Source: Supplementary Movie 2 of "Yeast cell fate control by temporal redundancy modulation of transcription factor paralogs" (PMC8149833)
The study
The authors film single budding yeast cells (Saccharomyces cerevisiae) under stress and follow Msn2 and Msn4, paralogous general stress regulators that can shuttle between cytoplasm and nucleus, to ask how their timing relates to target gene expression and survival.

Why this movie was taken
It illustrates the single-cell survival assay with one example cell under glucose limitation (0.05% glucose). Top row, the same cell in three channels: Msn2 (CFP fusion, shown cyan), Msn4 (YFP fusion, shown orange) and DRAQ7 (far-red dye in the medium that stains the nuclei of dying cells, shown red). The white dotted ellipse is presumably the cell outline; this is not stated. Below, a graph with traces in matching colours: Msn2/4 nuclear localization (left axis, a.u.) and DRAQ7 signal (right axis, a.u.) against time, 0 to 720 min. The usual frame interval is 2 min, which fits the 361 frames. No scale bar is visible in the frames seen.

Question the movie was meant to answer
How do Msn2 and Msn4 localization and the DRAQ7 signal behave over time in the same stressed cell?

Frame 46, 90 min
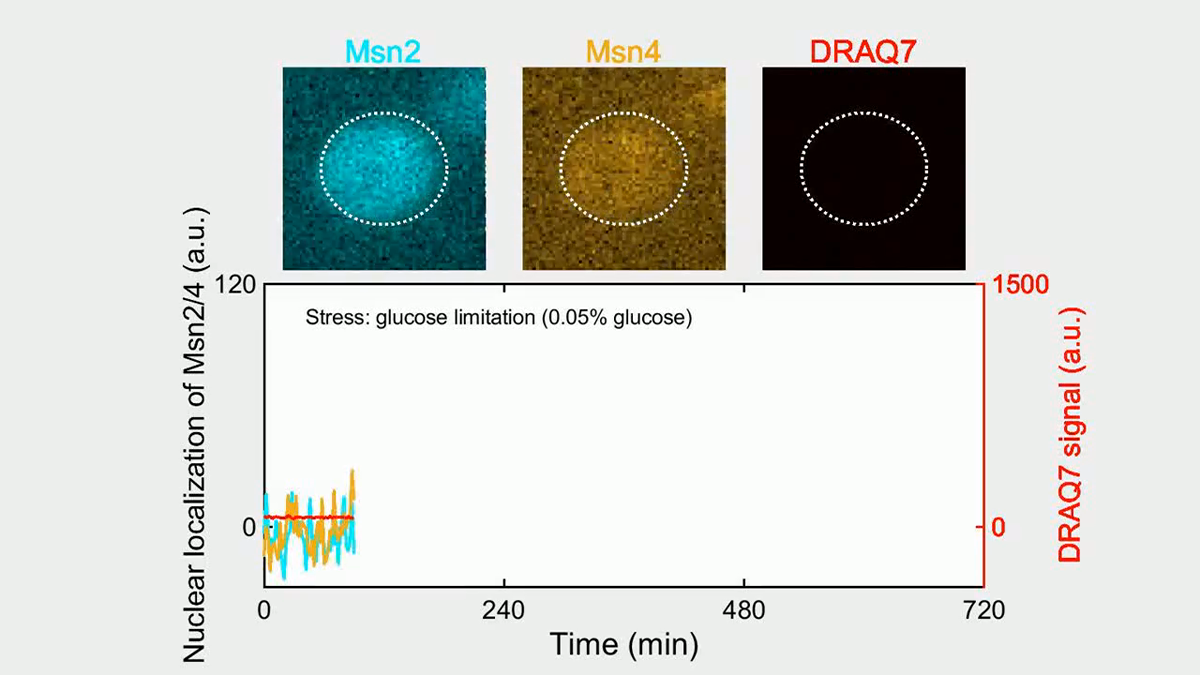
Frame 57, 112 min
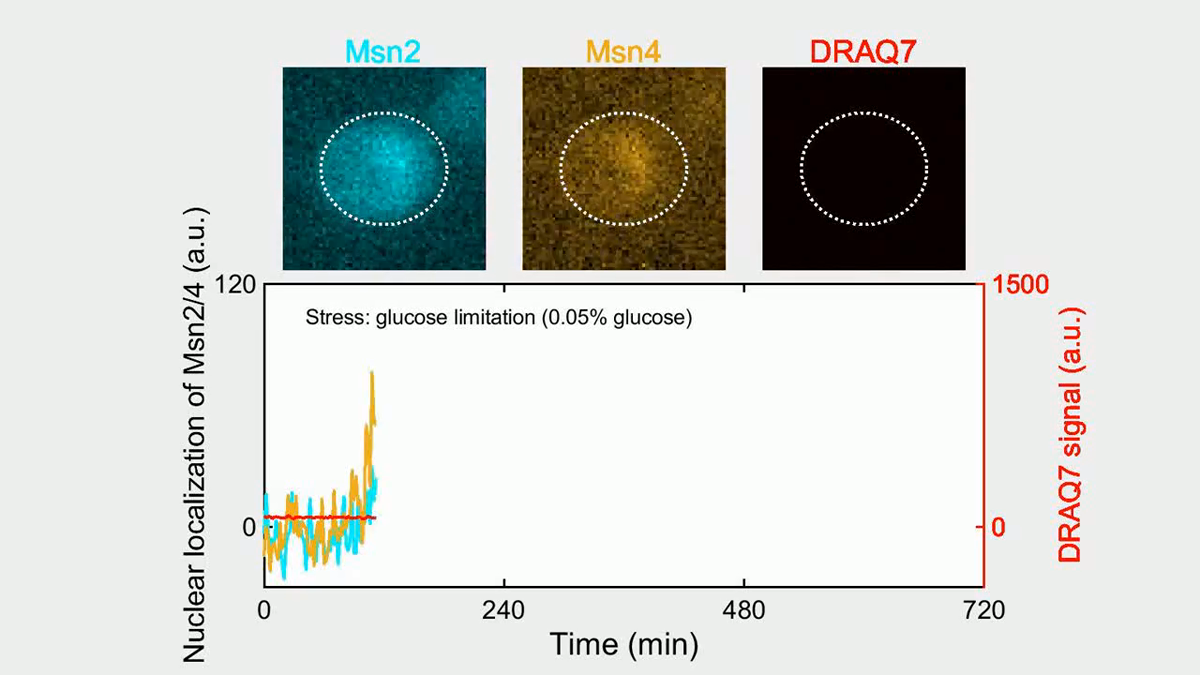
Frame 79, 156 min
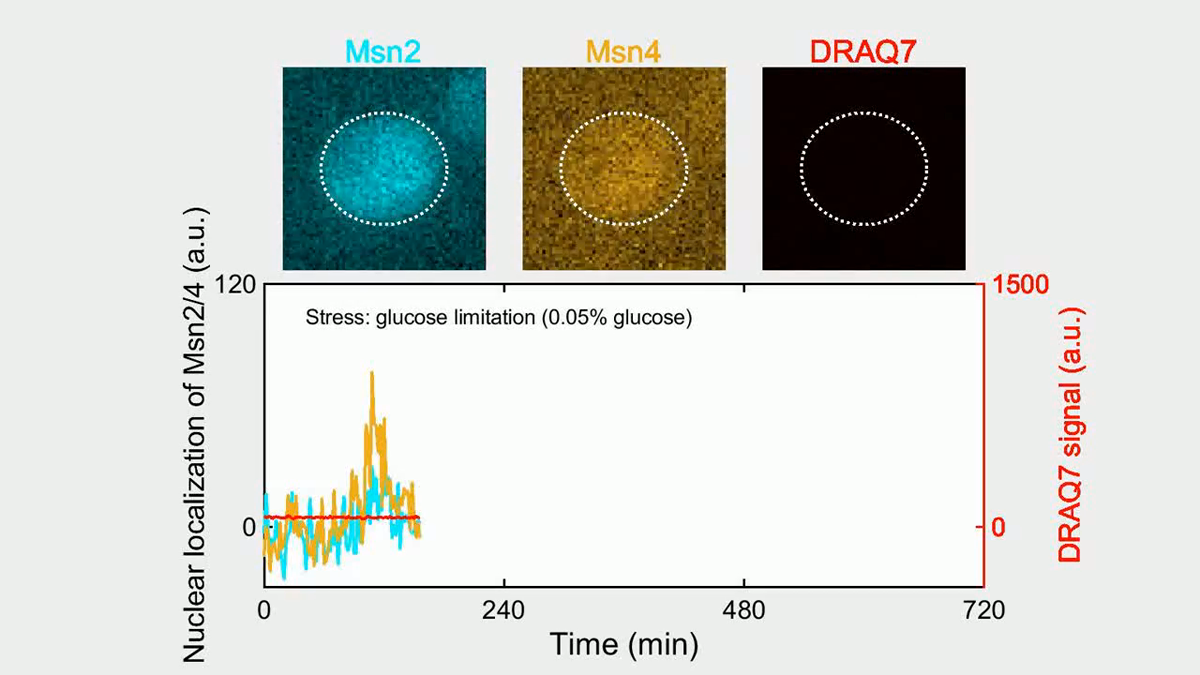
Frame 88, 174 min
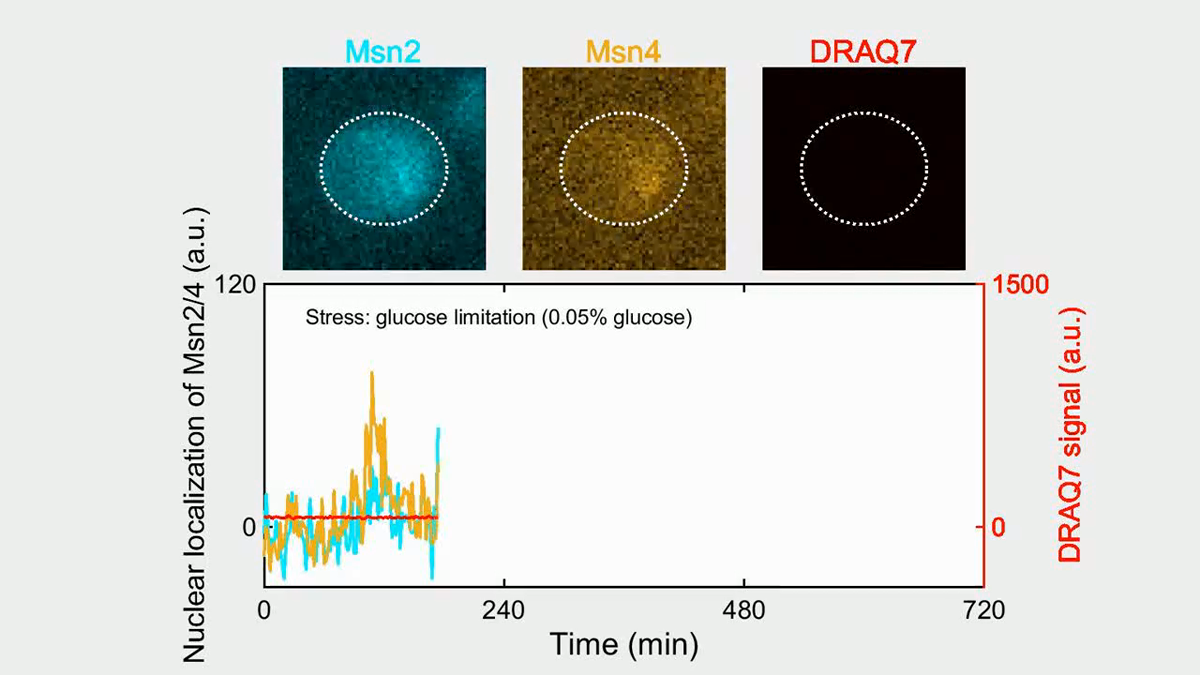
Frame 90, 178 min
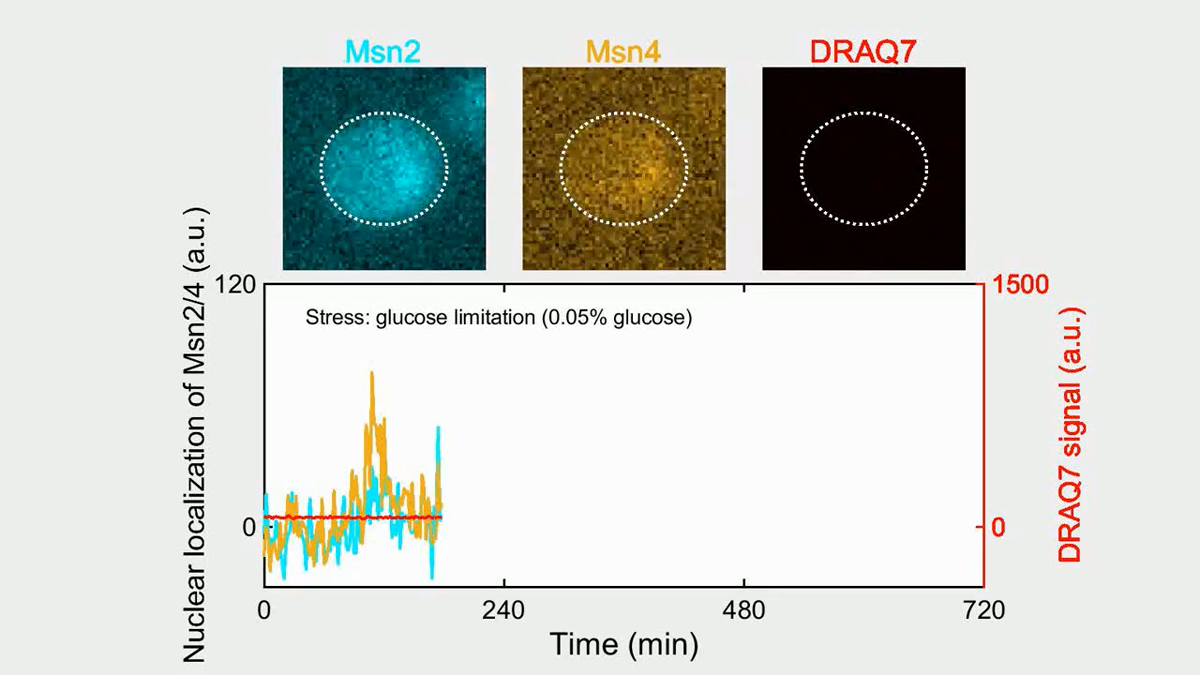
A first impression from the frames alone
The paralogues swap dominance within one cell: Msn4 leads the first import episode, Msn2 the later ones. Seen: Msn4 forms a compact patch and peaks near 75 at 108 min while Msn2 stays at or below about 30. Both pulse near 174 and 188 min. From about 198 min Msn2 climbs to about 85 at 232 min while Msn4's trace stays near or below zero. Established: kinase A restrains both factors, so a single shared signal would be expected to move both. Inference: a paralogue-specific phosphorylation, import or export step may change during sustained low glucose, for example Msn4 becoming refractory after its first entry. Main alternative: Msn4-YFP fades by about half over the later pulses and stays faintly denser at the nuclear site, so weak joint import could be hidden.

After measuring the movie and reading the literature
Yeast sister proteins diverge in one late episode
In one starved yeast cell two sister stress proteins both entered the nucleus in the first two measurable episodes, and in the third Msn2 entered with a weaker response from Msn4 than its fading label alone seems to explain, the kind of divergence the source paper already reports.

What this movie cannot show comes first: it follows one cell, without swapped tags or a nuclear marker, so neither a fixed order nor a cause can be established.

Msn2 and Msn4 are sister stress regulators that enter the nucleus in bursts. The first reader saw Msn4 lead the first burst and Msn2 the later ones. The plotted curves do show that. Measured in the images, relative to the rest of the cell, both proteins enter in two of three measurable episodes. Msn2 enters modestly in the first (1.60 against 1.42), and Msn4 re-enters strongly at 186-190 min (2.90 against 1.81; three frames only). This counts against Msn4 being refractory after its first entry. Corrected for remaining signal, the balance of the two responses at 188 min is not demonstrably different from the first episode (0.79 [0.53,1.19]).

The third episode, 220-234 min, does differ. Msn4's fluorescence has dropped to 0.44 of its early level, as in the neighbouring cell, while Msn2 holds. Fading therefore exaggerates the contrast, since the paper scores absolute brightness. Yet after correction the Msn4:Msn2 balance is still only 0.13 to 0.58 of the first episode, depending on baseline and on how much yellow signal is unspecific; the intervals stay below 1, at the extreme only just (0.98). I therefore withdraw my earlier statement that fading explains most of the handover.

Several measurements weaken this. Quiet periods alone let the Msn4 ratio wander from 1.42 to 1.86. Against a later baseline Msn4 does respond in the third episode, as strongly per remaining signal as in the first, while Msn2 responds about twice as strongly. The 174 min pulse is not resolved in my pixels. I put a real shift in this one episode at about 65%.

The one other two-colour movie has curves in the same order, but its late pulses contain both proteins. The weak late Msn4 response thus repeats in 0 of 1. Its Msn4:Msn2 gain also declines from early to late, which keeps a direction conceivable, not shown.

The source paper plots this cell, treats non-coincident pulses as its subject, explains them by unequal PKA affinity and a second kinase, and shows coincidence falling over hours at low glucose but not at 2%. Other groups found the pair well synchronised under other stresses. I judge this a known behaviour in one example cell. What remains is a caution: late "Msn2-only" pulses should be checked against each cell's remaining Msn4 signal.

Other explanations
A. Fading YFP alone hides an equal joint import in episode 3. For: Msn4 signal at 0.44, late-flank response per remaining signal compatible with episode 1 (x0.75 [0.42,1.16]). Against: Msn2 response about doubled without a matching Msn4 rise; balance intervals below 1. About 30%.
B. Msn4 is refractory after its first entry. Against: it re-enters at 186-190 min with N/C 2.90, 1.41 [0.94,2.07] times episode 1 per remaining signal (3 frames). About 3%; a later loss of response remains open.
C. Stochastic divergence with unequal PKA affinity and a second kinase (candidate Yak1). The paper's model, tested there by PKA and Msn2 mutants, not tested in this movie. Preferred cause if the shift is real, about 50%.
D. A programmed Msn4-first, Msn2-later order. For: 2 of 2 example cells have traces in this order, and in Movie 1 the Msn4:Msn2 gain also declines (0.75/0.13 early, 1.70/0.69 middle, 1.13/0.61 late). Against: late Movie 1 pulses still contain Msn4; the 0.05% heat map shows no obvious universal order by eye. About 10%.
E. Focus or display scaling. Against: Msn2 stays bright to 234 min; N/C cancels gain; offsets of +/-3 grey levels do not change the ordering. About 5%.

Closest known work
Nearest: PMC8149833 (opened, source). Same cell, same divergence, and its decline of coincidence with time. Left as new: only the check of each pulse against the remaining Msn4 signal, and an untested hint of direction.
PMC5047750 (opened passages): Msn2-RFP and Msn4-YFP in the same cells under inhibitor, KCl and ethanol; timing correlates, Msn4 level more variable between cells. Differs: not sustained low glucose, no change of balance within a cell.
PMC6874299 (opened passages): Msn4-GFP and Msn2-mCherry stay highly synchronised after salt stress, including later pulsing, scored as nucleus/cytoplasm ratio. Differs in stress and tags; no late Msn2-led episode in the passages read.
PMC5974876 (opened, front matter only): oscillation of Msn2 and Msn4.
PMC5376668 (abstract only): blue light drives Msn2 oscillation, so imaging may add stress.

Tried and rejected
A check included the graph axis in the background; redone in a check. A patch score divided by cell mean blows up when Msn4 is faint; dropped. My first claim that fading explains most of the handover (about 75%) was withdrawn after a check. Movie 1 frame-by-frame N/C with the spot chosen from both channels (late correlation 0.70, mid 0.77) may be biased upward; repeated in a check with the spot chosen from Msn2 only or Msn4 only (late Msn4 +1.13 and +1.14). The four late pulse times were still picked after seeing a check, so their size is probably overestimated; the fixed 206-240 min window of a check gives the smaller rise from 1.40 to 1.88 (Msn4) and 1.28 to 1.61 (Msn2). Movie 1 noise-scaled totals jump at 112-146 and about 238 min and were not used. Absolute N/C was not compared between channels, only changes relative to an earlier episode.

